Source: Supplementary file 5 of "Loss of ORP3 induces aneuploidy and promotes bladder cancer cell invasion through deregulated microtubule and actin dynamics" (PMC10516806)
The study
The authors lower ORP3 with shRNAs in Y235T cells (telomerase-immortalised, from normal human ureter epithelium) or express extra ORP3 in UMUC3 bladder cancer cells, and examine cell division, the cytoskeleton, migration and invasion.

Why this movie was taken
It is one of four live-cell movies of microtubule plus ends. Cells express EB3-eGFP (green), an end-binding protein that marks the growing plus ends of microtubules. The file has no descriptive caption; from the file order it is probably UMUC3 with ectopic ORP3, but it could be the empty-vector control or a Y235T condition. The text describes the measurements as mitotic, but the stage of this cell is not stated. Single panel, 63x objective, 37 °C, one frame every 3 s; the printed clock runs from 0 to 90 s. Scale bar 2 µm.

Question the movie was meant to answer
How do EB3-marked microtubule plus ends move in this cell, and how fast, for comparison with cells that have a different ORP3 level?

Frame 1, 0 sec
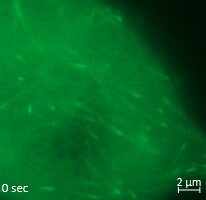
The plus ends of many microtubules are probably growing in this part of the cell, each capped by EB3-eGFP, though a single frame cannot show movement. Microtubules lengthen by adding GTP-tubulin at their plus ends. EB3 binds the young lattice there and lets go as it matures behind the tip, so a growing end carries a comet that fades when growth pauses or switches to shrinkage. The comet tracks growth, not whole microtubules or their shortening.

Here the comets are short streaks, about 0.5 to 1.5 µm long, over a bright haze of unbound and out-of-focus EB3. Many between the cell interior and the free margin lie roughly parallel, and several are brighter at the end nearer the margin with a tail behind, which suggests growth outward from a more central organising site. Others lie at different angles, and a few fainter, longer lines may be EB3 bound weakly along the lattice. The dim inner area might be the nucleus or another excluded volume. No spindle or aligned chromosomes are evident, but the field covers only about 18 µm, so the cell-cycle stage stays open.

The coming frames will test comet direction and speed. Whether ORP3, a lipid-transfer protein, alters them requires the comparison cells.

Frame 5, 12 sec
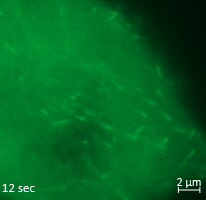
The plus ends are growing, and most of those between the interior and the free margin advance outward, confirming the polarity the first frame suggested. One well-isolated comet moves about 1.6 µm toward the margin in 12 s, taking smaller steps toward the end. It and several neighbours give roughly 0.1–0.2 µm/s (6–12 µm/min), within the range known from other cultured cells. These are hand estimates from a few comets in the focal plane, so movement in depth would lower them.

Growth is not all one way: a comet deeper in the cell travels away from this margin at about 0.1 µm/s, and others near the lower margin grow outward at steep angles to the main stream, crossing its path. That fits microtubules from an organising site between them, or mixed polarity. One interior comet advances, then spreads and almost vanishes by 12 s, through either loss of its EB3-binding cap or departure from focus. A stationary interior spot could be a microtubule growing along the viewing axis or an EB3 cluster.

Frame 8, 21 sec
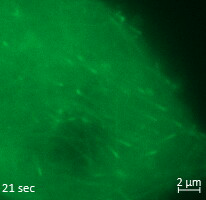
The plus ends keep elongating at much the same pace, while the set of growing ends in view partly turns over. Beside the dim inner region, two microtubules extend outward for the full 9 s, their EB3 comets covering about 1.2–1.3 µm (0.13–0.15 µm/s). One comet sharpens from a faint spot into a long streak; the other turns more steeply toward the lower margin, probably because its microtubule bends as it grows.

Nearer the free margin, an outward-growing comet takes its smallest step between 18 and 21 s as it dims. A streak along the cell edge also fades after 15 s. In other cells, ends at the cortex often pause or switch to shrinkage, but leaving focus would look similar. New comets deeper inside could be rescued, newly nucleated or entering focus.

One spot far inside stays put, though dimmer. Axial growth at these speeds should soon leave focus, so an EB3 cluster now seems likelier.

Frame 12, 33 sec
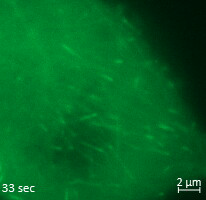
The microtubules keep growing, but at unequal rates. On the inner side of the dim region, an EB3 comet lengthens as its plus end covers nearly 2 µm in 12 s (about 0.15 µm/s). Between the dim region and the lower margin, the steeply turning microtubule reaches roughly 0.25 µm/s; its comet stretches to about 3 µm by 27 s, then its end stalls and fades by 33 s. Faster growth is known to lengthen comets because more young lattice trails the tip, though weak lattice binding could add to this tail. Fading fits loss of the cap or of focus.

Comets also cross the dim region, so microtubules run over or under it. At about 5 µm across it is small for a whole nucleus, so it may be only the part of one near this focal plane, or another excluded body. Deeper in the cell, another plus end grows inward at about 0.14 µm/s, antiparallel to its outward neighbours, strengthening the case for mixed polarity.

Nearer the margin, a bright spot appears at 27 s, elongates in place and blurs by 33 s, probably a plus end growing steeply through focus. The fixed interior spot almost vanishes at 24–27 s and is bright again at 30 s, within about 0.3 µm of its old place. A steady EB3 cluster would need a focus change to do this; a site where plus ends pause or start could do it too.

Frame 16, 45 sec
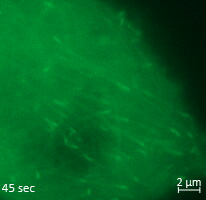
The microtubules keep growing at about the same average rate, but individual plus ends now show stop-and-go growth. The fast end that had stalled and faded by 33 s, between the dim region and the lower margin, carries a bright, compact EB3 comet at almost the same place at 36 s and creeps on about 0.4 µm by 42 s. Its microtubule probably paused and rebuilt its cap, though a return to focus or a second end on the same track could look alike.

In the dim region, one comet advances roughly 2 µm in 12 s (0.17 µm/s), while another close behind, on nearly the same line, jumps ahead by 36 s, barely moves until 42 s, then creeps on. The two microtubules probably run side by side, so local position alone would not explain the stall; EB3 staying on suggests the cap was not fully lost. At the region's rim, a plus end dims and slows at 39 s, then resumes, averaging about 0.1 µm/s. Other ends enter the region from its inner side at about 0.1 µm/s; the V they form by 45 s looks like crossing, not necessarily branching.

Nearer the margin, a comet growing at about 0.13 µm/s dims by 42 s and spreads into a faint line by 45 s, about 3 µm short of the edge. If its cap was lost, cortical contact was not required; a loss of focus would look the same.

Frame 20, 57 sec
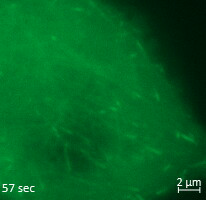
The microtubules continue to elongate without a clear change in average rate, and the V in the dim region separates as expected for two crossing microtubules rather than a branch. One plus end passes the line of its neighbour by 48 s and grows steeply toward the lower margin, about 2.4 µm in 12 s (0.2 µm/s). Its EB3 comet straightens, lengthens, then dims as its last step shortens. The follower that had stalled while capped now resumes, covering about 1.1 µm between 45 and 51 s (nearly 0.2 µm/s) behind the leader, then stops and fades by 57 s. Growth can therefore restart from a pause without the cap having visibly disappeared. The leader itself grows at about 0.1 µm/s and fades into a thin line.

Deep in the cell, the long-fixed EB3 spot has elongated and, by 48 s, moved outward about half a micrometre from its old place; it is gone by 54 s. That motion fits a plus end growing from a paused state or a fixed starting site better than a lasting cluster.

Close to the free margin, one plus end advances about 1.5 µm (0.13 µm/s) and is still brightly capped, so nearing the cortex has not ended its growth. Two others lie nearly parallel to the edge; one steps forward between 51 and 54 s, then stalls. Their microtubules may be deflected along the cortex, as known in other cells, though contact cannot be resolved here.

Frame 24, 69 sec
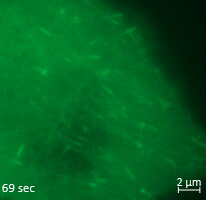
The microtubules keep growing at about the same average rate, and one plus end now shows the recovery half of stop-and-go growth. Between the dim region and the margin, its EB3 comet becomes faint and nearly halts at 60–63 s, then sharpens and accelerates, covering about 1.8 µm in all (0.15 µm/s). The microtubule probably paused and rebuilt its cap, though a dip out of focus could cause the fading.

The brightly capped end near the margin continues outward at about 0.1 µm/s and dims as it leaves the field. The steep microtubule in the dim region barely advances after 57 s, and its comet is lost by 66 s, through cap loss or defocus.

Inward growth persists: on the side of the dim region away from the free margin, one plus end climbs away from the lower margin at roughly 0.2 µm/s. Deeper in the cell, a compact EB3 spot elongates and moves inward about 1 µm, so it is a growing end. It lies on the same line as the inward-growing end followed from 21 s, which suggests that this track is used by inward growth more than once, or that one microtubule paused and regrew along it. It is over 4 µm from the site of the earlier fixed spot, so it is a different end.

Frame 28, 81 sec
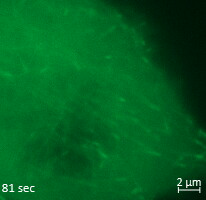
The plus ends keep growing at much the same average rate, and the free margin now gives the clearest view yet of growth ending there. One EB3 comet runs about 1 µm outward into the thin edge by 75 s, then stops and fades in place over the next 6 s. That fits a microtubule that meets the cortex, stalls and loses its cap, though contact itself is not resolved. Farther along, another plus end creeps along the margin at about 0.1 µm/s, against the main stream, so reaching the edge need not end growth.

Two plus ends in tandem between the dim region and the margin advance at nearly 0.2 µm/s, then both become hard to find at 81 s. Nearby, a third microtubule bends steeply toward the lower margin, slowing and dimming by then. Many comets look weaker at 81 s, so a small focus shift could explain part of this apparent cap loss.

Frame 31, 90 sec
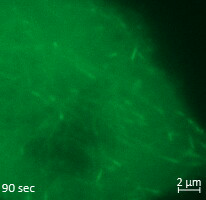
The plus ends grow to the last frame without a clear change in average rate. Comets across the field stay as faint as at 81 s, and a similar dip around 57 s had recovered by 69 s. Since many ends still advance, a focus change on top of slight bleaching is likelier than mass cap loss. Toward the margin, one end covers about 1.7 µm, but its successive 3 s steps shrink from roughly 0.8 to 0.2 µm as EB3 dims, probably a slowdown with a shorter cap. Two others, on the inner side of the dim region and between it and the lower margin, average 0.16–0.19 µm/s. The steeply bending microtubule that had dimmed seems to recover: its EB3 brightens at 84 s, holds, then extends toward the lower margin by 90 s.

On the dim region's inner side, the plus end that has been climbing from the lower margin since about 60 s keeps growing inward to 87 s, then its EB3 fades by 90 s. A separate compact spot appears nearby at 87 s and stays put, where a similar spot sat at 60–63 s; it could be an end growing along the viewing axis or a site where ends start. By 90 s more EB3 lies along the free edge, consistent with growth deflected there, though late arrivals cannot be tracked.

This cell thus shows mainly outward, stop-and-go growth at around 0.1 µm/s, with faster ends near 0.2 µm/s and some inward growth; any ORP3 effect needs the comparison cells.

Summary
Microtubules explore this part of the cell by adding tubulin at their plus ends. EB3 binds the young lattice there, so each comet reports growth and fades when the cap is lost or the end leaves focus. By 12 s most plus ends are seen advancing from the interior toward the free margin, at around 0.1 µm/s, the faster ones near 0.2 µm/s. A minority grow inward or cross the main stream; one inward end climbs from the lower margin for nearly half a minute before fading by 90 s.

Individual ends are irregular. One reaches about 0.25 µm/s, stalls and fades by 33 s, then carries a bright comet again at the same place by 36 s and creeps on. Another halts while still capped at 36–42 s and resumes between 45 and 51 s. A third fades at 60–63 s, then recovers by 69 s. Comets cross the dim region throughout, so microtubules pass over or under it. At the margin, one end stops and fades between 75 and 81 s, while another creeps along the edge. The field keeps many growing ends to 90 s, with no clear change in average pace. Shrinkage itself cannot be seen with EB3.

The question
The movie answers partly. In this cell, EB3-marked plus ends move mainly outward in nearly straight, stop-and-go runs. Following the brighter comets through the whole movie gives a median of about 0.09 µm/s (5–6 µm/min), pauses included, with most between 0.06 and 0.14 µm/s and similar values early and late; conspicuous single ends run at 0.1–0.2 µm/s. About six in seven move toward the free-margin side. Averages of 11–13 µm/min are reported for EB3 in other cultured cells [PMC4911123, PMC3404095], so these ends are somewhat slow, although tracking methods differ.

Movement in depth lowers these speeds, and only some tens of ends were followed. A sister movie of the same length gives much the same speed, but its cell's identity is not labelled. No spindle is visible, so the field does not show that the cell is mitotic. Its ORP3 level is unconfirmed, and one cell cannot show an ORP3 effect.

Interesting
Some plus ends grow inward beside outward-growing neighbours, and an interior spot that held its place for some 40 s was replaced by an end moving outward from it. This could mean nucleation away from the centrosome, perhaps at the Golgi, where a subset of microtubules is known to start [PMC4639703], or simply microtubules that curve back or pause. I am fairly sure of the directions, unsure of the origin. Regrowth after nocodazole washout, with centrosome and Golgi markers, would test it.

Some ends stall while keeping EB3, and others dim and then recover near the same place. Caps may survive brief pauses or be rebuilt, allowing growth to resume without visible shrinkage. In other cells, EB3 disappears for about 9 s on average in gaps read as pauses [PMC4911123]. I am fairly sure of the capped stall and restart, less sure of the dimming, because focus varies. Fast volumetric imaging of EB3 with labelled tubulin would separate pausing, shrinkage and defocus.

Near the margin, one end stops and fades while another travels along the edge. Approach angle or local cortical capture, for example by CLASP or adhesion-linked proteins, might decide the outcome. This is a guess from very few ends. TIRF imaging with cortex and adhesion markers, scoring many arrivals before and after CLASP depletion, would test it.

